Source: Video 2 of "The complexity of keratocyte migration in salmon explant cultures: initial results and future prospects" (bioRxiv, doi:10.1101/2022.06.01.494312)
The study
The authors place scales plucked from freshly killed farmed Atlantic salmon (Salmo salar) on glass-bottom dishes and film, without labels, the skin epithelial cells (mainly keratocytes) that come off them, as sheets and as single cells.

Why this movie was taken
It gives a wide overview of cell sheets ("avalanches") from two different scales of the same fish in one dish. Differential interference contrast (DIC), greyscale, no stain; adjacent fields are stitched into one view, so tile borders are visible. Room temperature, in saline (HBSS) with antibiotics and no added nutrients; 10X objective unless otherwise stated. Overview series were taken every 2 min; the printed clock runs 0 to 720 min over 37 frames, so about 20 min per frame if evenly spaced. Scale bar 500 µm. Days since harvest are not stated for this movie.

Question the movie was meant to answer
How do cell sheets from two separate scales behave over hours when they share the same dish?

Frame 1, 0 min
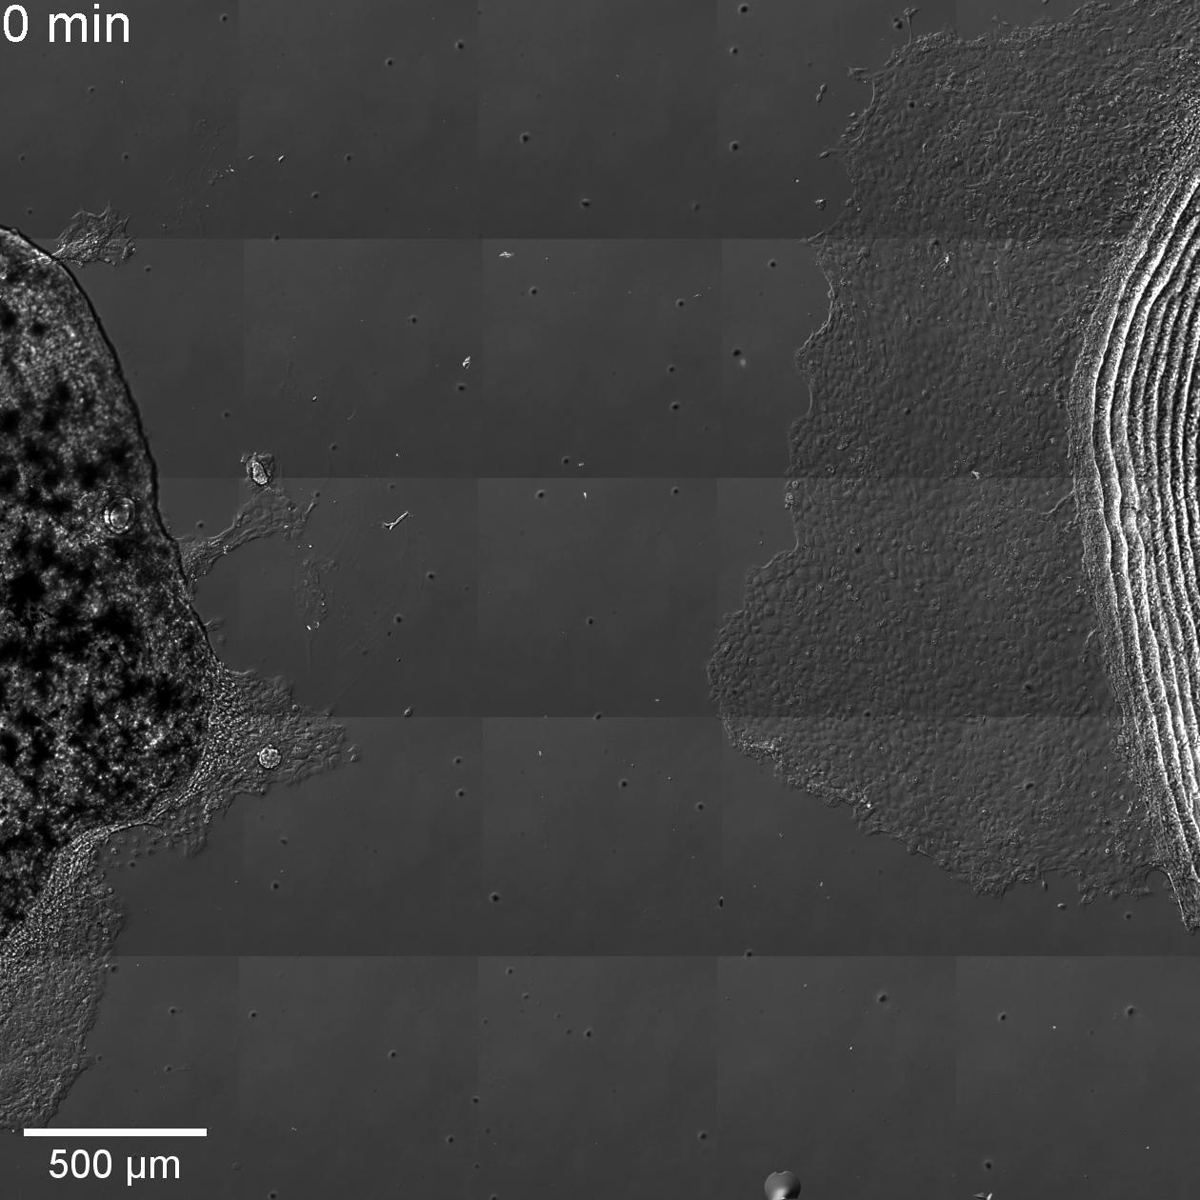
Two salmon scales are seeding the same glass with epidermis. On the living fish, keratocytes cover the scales and close wounds by crawling quickly, pushing out actin-rich lamellipodia while cell-cell junctions keep them together as a sheet. Plucking a scale creates free epithelial edges, and the glass offers them a surface to invade. With no nutrients in the saline, expansion over 12 h probably relies mostly on migration, spreading and stored energy rather than division.

The two explants start in very different states. The scale with exposed growth ridges (circuli) has already released a broad, cohesive sheet reaching about 1 mm from its rim, with cells in a continuous pavement and a lobed front. The other scale, mottled by dark patches that are probably pigment cells, has released less: a wedge of cells packed tightly at the rim and flatter toward its tip, a thin multicellular strand, a few small outlying patches, and a larger sheet lower along its margin. The strand suggests cells pulling outward while still anchored to the scale, though one frame cannot show tension or direction.

Nearly 1 mm of open glass separates the nearest fronts. The movie tests whether each sheet advances, stalls or retracts, and whether they merge or stop if they meet.

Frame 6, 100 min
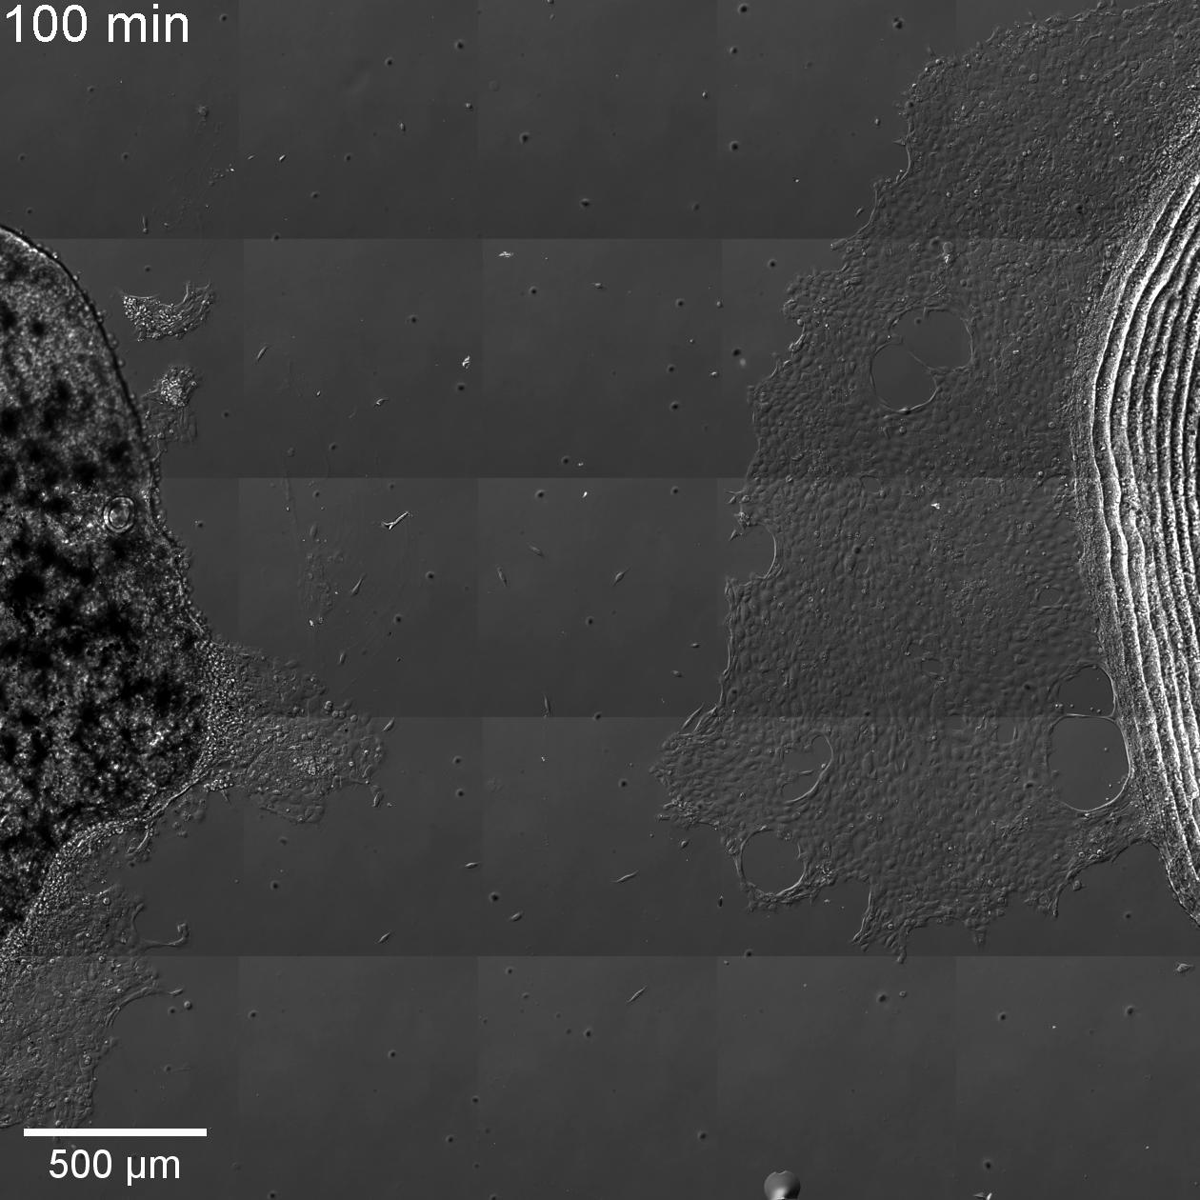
The circuli-bearing scale's sheet is still expanding, but unevenly, and it begins to pull itself open. Its lower flank makes the largest gain, up to about 350 µm in 100 min (3.5 µm/min), the middle margin and leading lobe advance roughly 100-180 µm, and in-view coverage grows by about 6%. The upper margin meanwhile withdraws by up to 170 µm, and the lower edge close to the scale pulls back. Slits appear in the pavement by 40 min and become rounded gaps from 60 min, two of them near the scale rim. Their smooth, arched rims suggest that cells pulling in different directions part at weak junctions or adhesions, with actomyosin probably tensing the rims; local cell loss could also contribute.

The pigmented scale's wedge creeps outward about 80 µm, narrowing the gap between sheets to roughly 750 µm. The upper patch breaks free and travels as a crescent-shaped cluster, so these cells can migrate collectively without their anchor. The strand thins, then shortens into a compact patch beside the rim, supporting tension but not net outward movement. Small elongated cells, probably single keratocytes, now dot the open glass; their origin is unclear.

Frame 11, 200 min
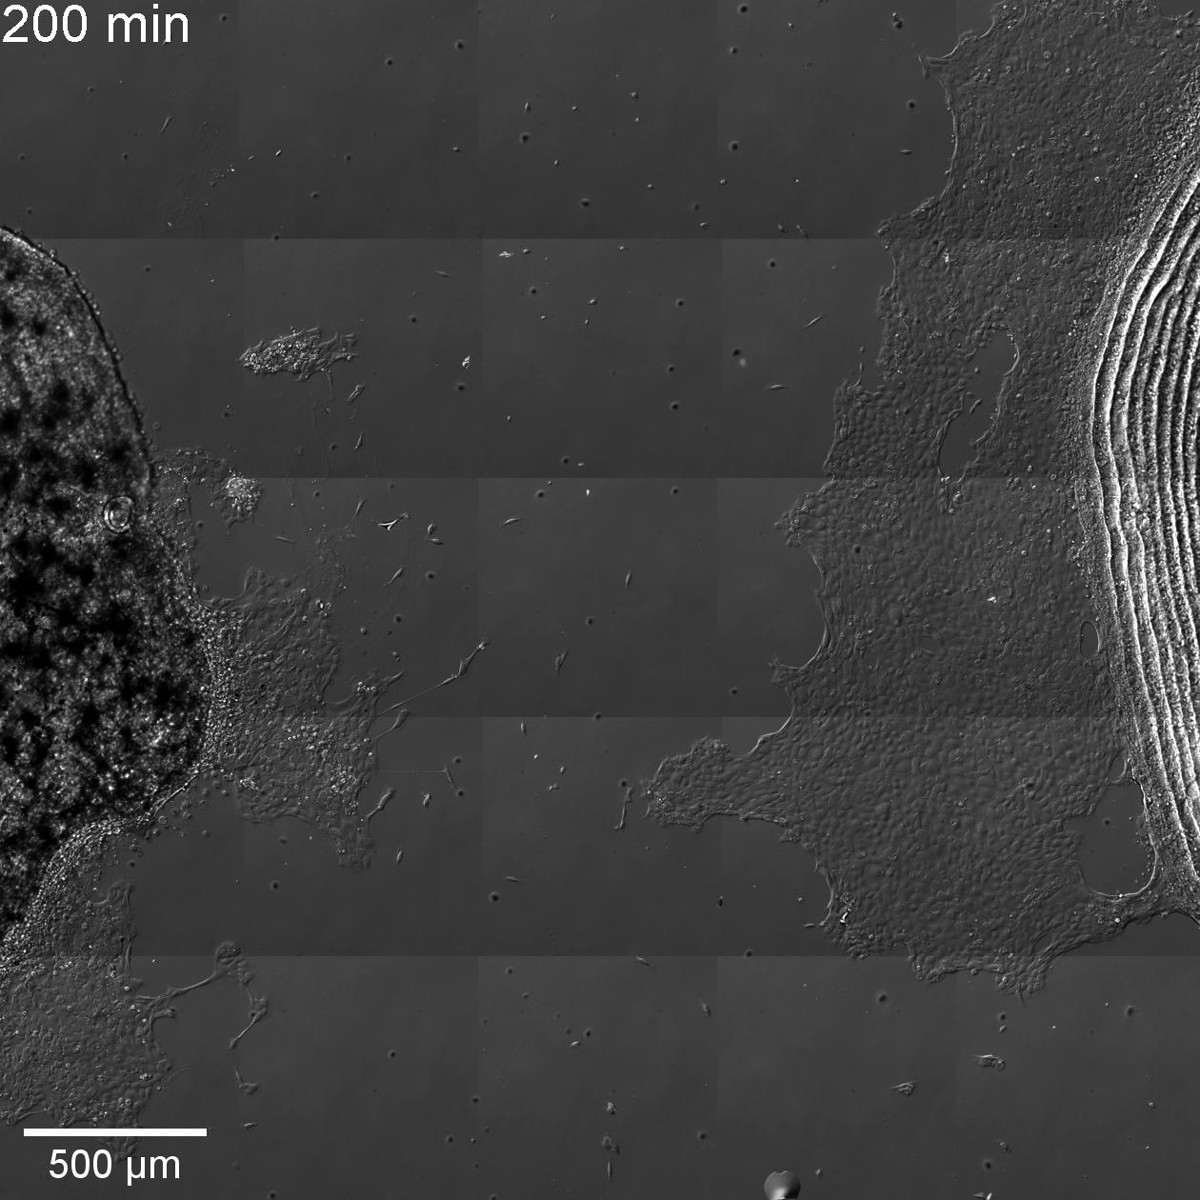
The circuli-bearing scale's sheet is now contracting and shearing along the rim more than it is invading. Its middle margin withdraws roughly 150-230 µm toward the scale, while the leading lobe stalls after about 120 min and is left as a narrow finger. Junctions and adhesions holding there probably resist recoil around it. The paired upper gaps fuse, then narrow to a slit; one gap near the lobe opens through the margin and the other closes. The rim-side opening shifts along the scale as the lower cells spread downward, so gaps are not simply growing wounds.

The pigmented scale's wedge broadens along its rim but hardly advances, so the sheet-to-sheet gap stays near 750 µm. Elongated cells pull out of its tip as a thin chain reaching roughly 300 µm, suggesting traction outpacing cohesion. The free cluster travels about 380 µm, changing shape. The compact patch also migrates outward, trailing cells back to the rim, so its earlier shortening was not a lasting retreat.

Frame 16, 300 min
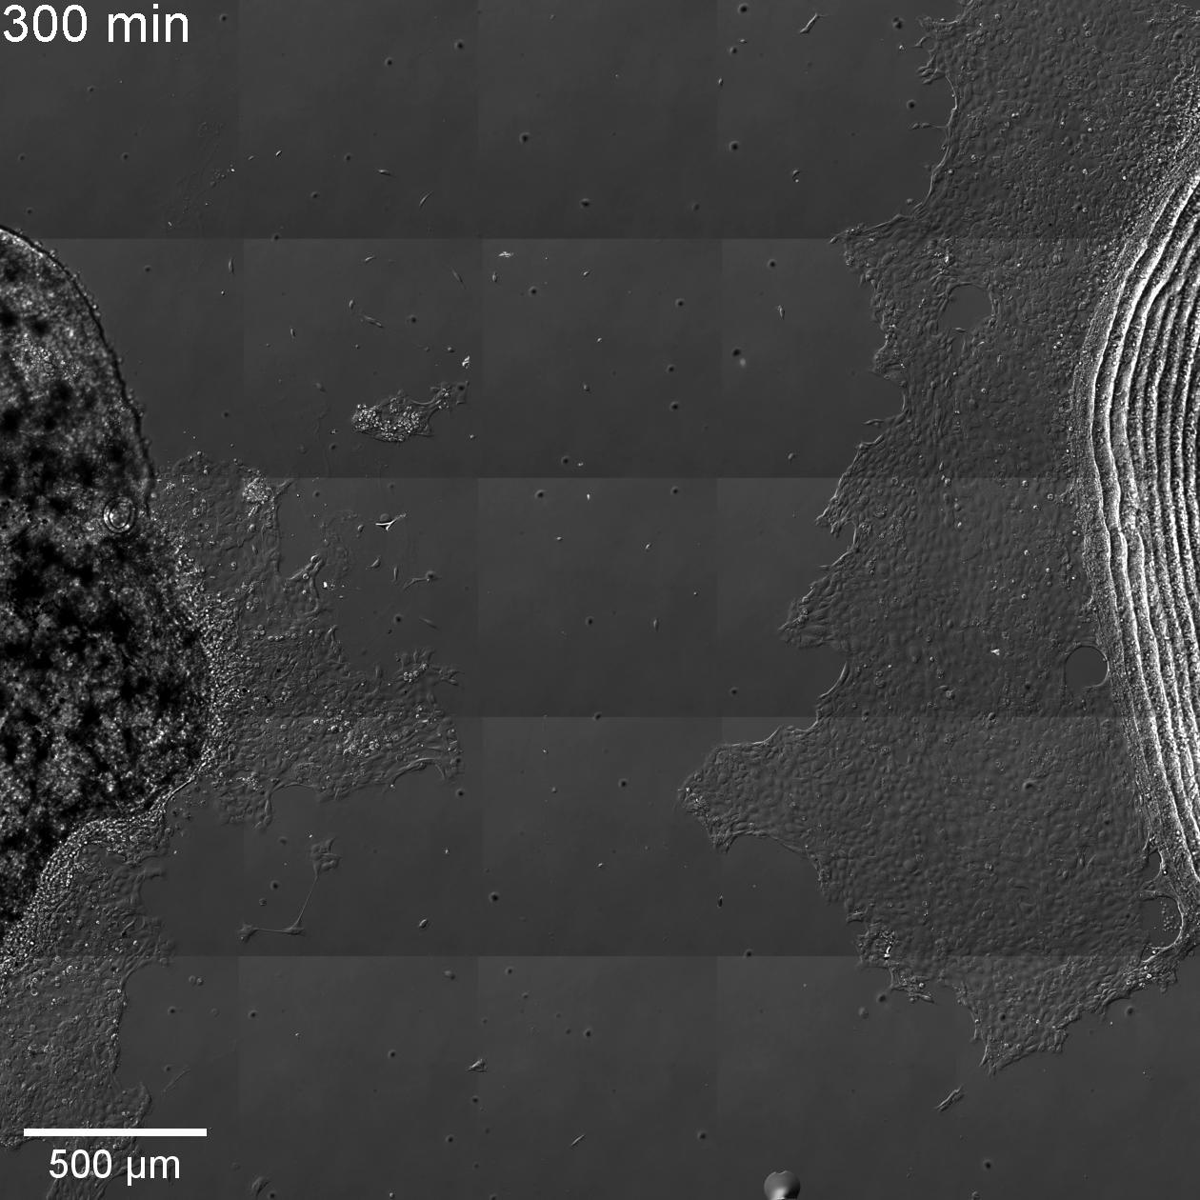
The pigmented scale's epidermis has become the more invasive front. The thin chain at its wedge tip is gone by 220 min, then the wedge itself advances steadily by about 230 µm as a cohesive sheet. The compact patch and wedge join along the rim, filling the notch between them, so cells from one scale can probably rebuild junctions on contact. The free cluster crawls another 340 µm toward the opposite explant (about 3.4 µm/min), led at times by elongated cells.

The circuli-bearing scale's sheet is remodelling rather than simply contracting. Its narrow finger loses about 90 µm at the tip but thickens at its base as neighbouring cells fill in, while a lower tongue advances roughly 200 µm. The upper slit closes to a round remnant and the lower rim opening shrinks, yet a smaller rim opening enlarges to about 120 µm, suggesting tension shifts locally. The inter-sheet gap narrows to roughly 600 µm, still without contact.

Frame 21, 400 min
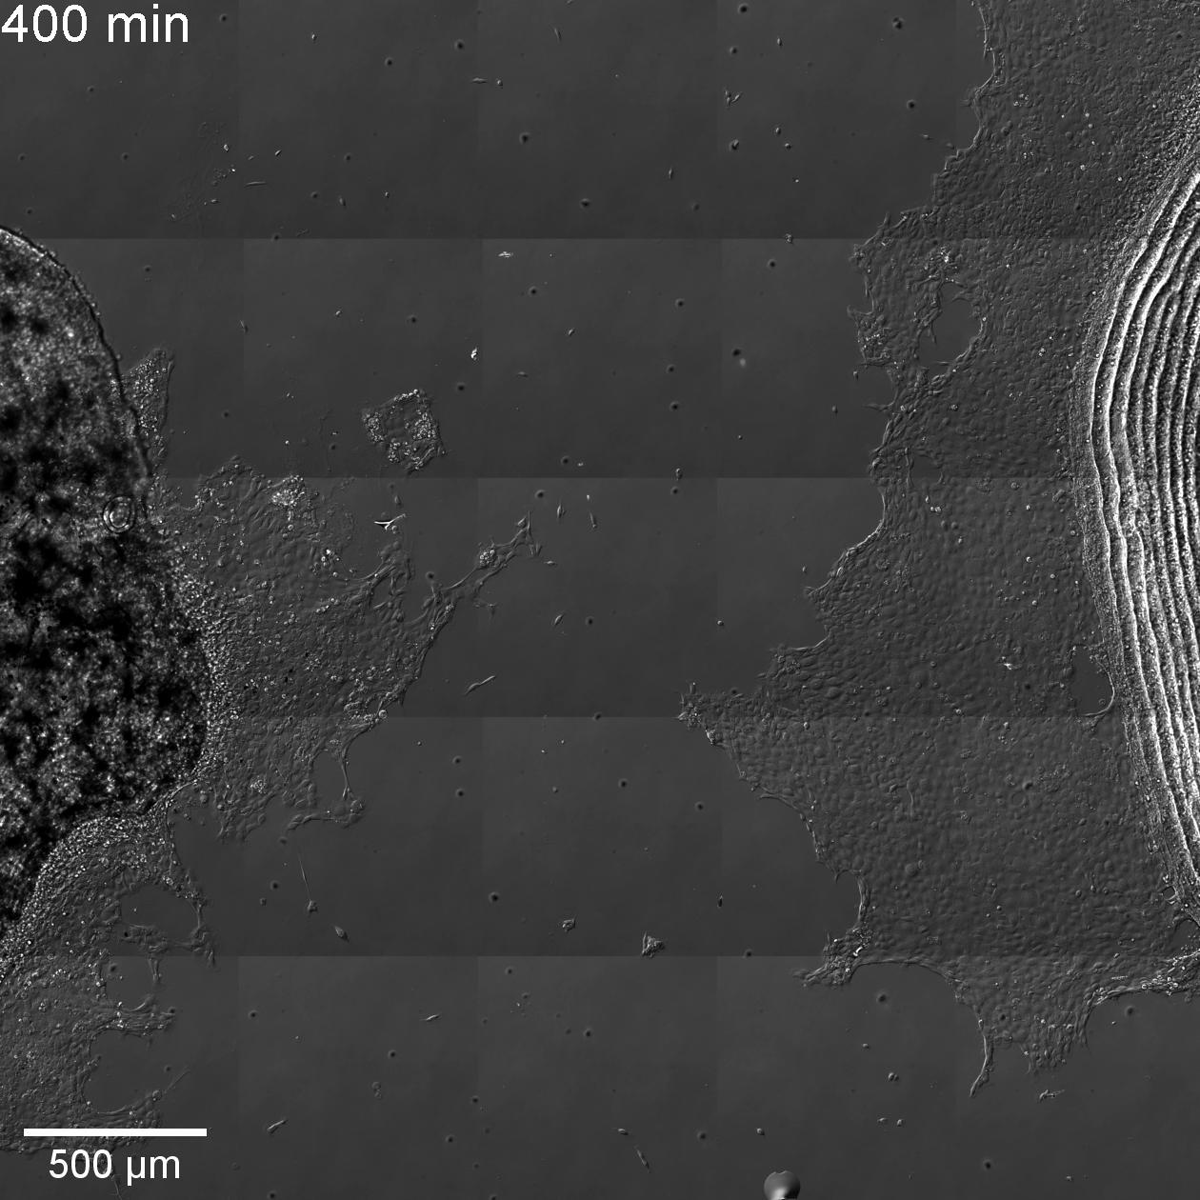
The pigmented scale's epidermis is trading its single advancing front for traction in several directions. From about 320 min its blunt wedge tip splits: one limb stretches obliquely outward into a thin chain of elongated cells, about 220 µm beyond the old tip, and the other bends downward and later shortens. The margin between them recoils roughly 200 µm into a smooth, concave arc, probably under actomyosin tension, while pavement fills the notch above. The cohesive advance noted earlier was therefore temporary. The neighbouring lower sheet opens gaps and frays into strands, and a new patch emerges on the upper rim by 380 min.

The free cluster stalls and closes into a ring, perhaps because its leading cells no longer share a direction.

On the circuli-bearing scale, the finger is absorbed into a broader wedge as its lower flank withdraws and the notch above fills. The upper margin retreats, and its gap reopens. The nearest fronts remain about 600 µm apart.

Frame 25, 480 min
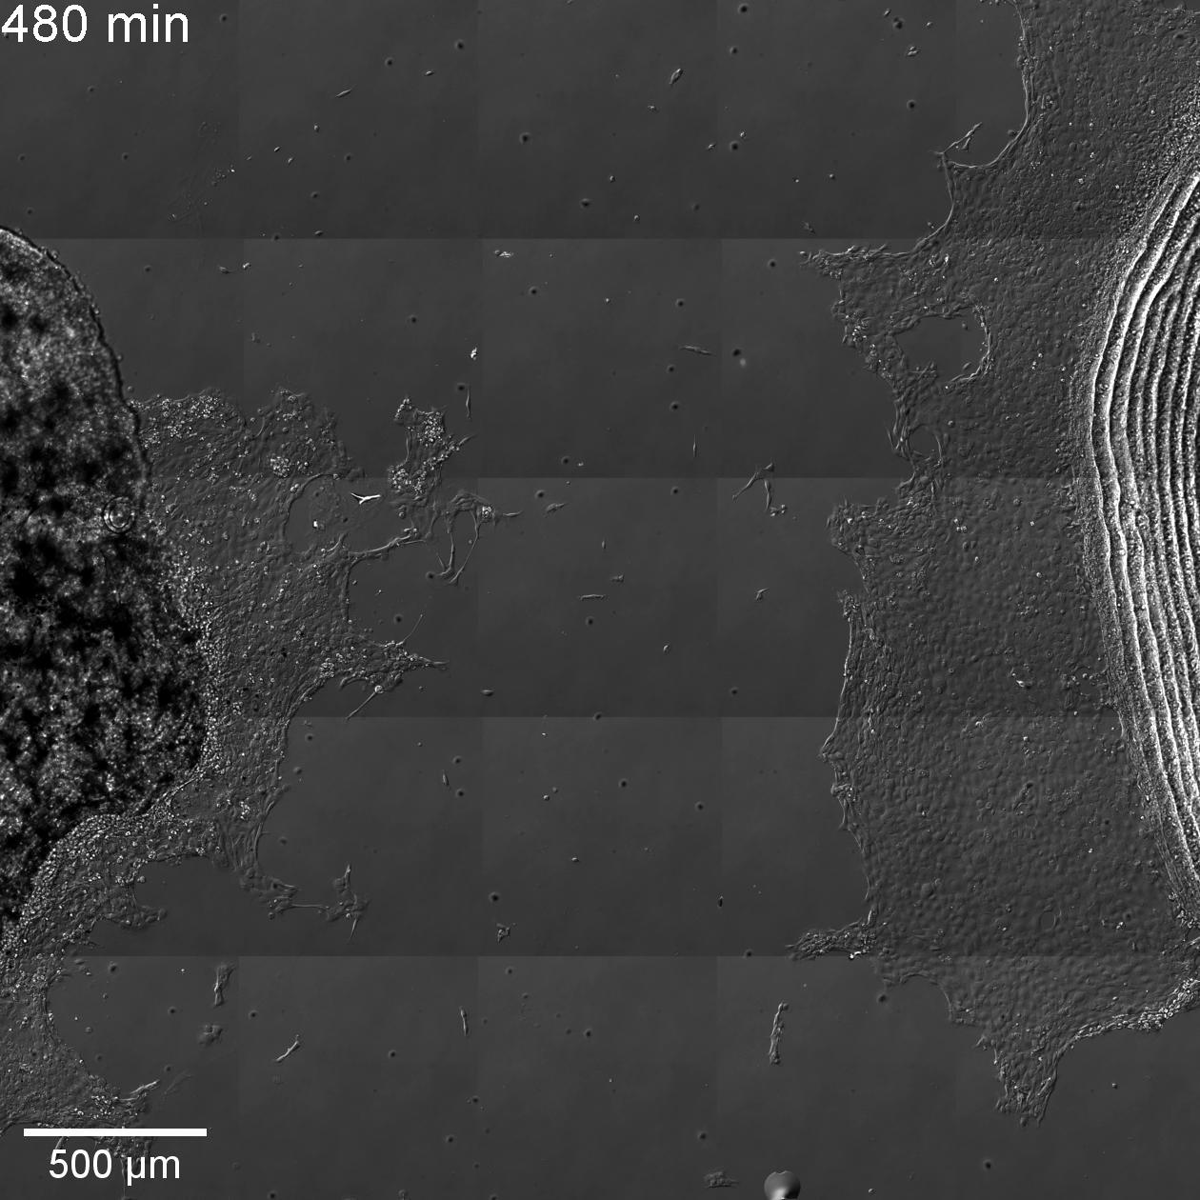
The two sheets separate mainly because the circuli-bearing scale's front withdraws. Its wedge retreats by about 400 µm (roughly 5 µm/min), fastest around 420-460 min, while cells in the notch above advance about 140 µm, leaving a nearly straight edge. That sustained pace suggests active contraction and cell rearrangement rather than one elastic snap after detachment. The upper margin bows inward beside an outward-pulling spur and the nearby gap widens, yet the rim opening closes and the lower tongue gains about 150 µm.

On the pigmented scale, the distal chain recoils by only about 100 µm and its tip has partly recovered by 480 min. The larger change is behind it: rounded bays cut into the wedge and reduce its outer pavement to branching cords, probably where traction exceeds cohesion. Nearer the rim, the wedge joins the new upper patch and the lower sheet, so cohesion is being restored there. The free ring opens and elongates toward the cords, though contact is uncertain. The inter-sheet gap has widened to about 850 µm.

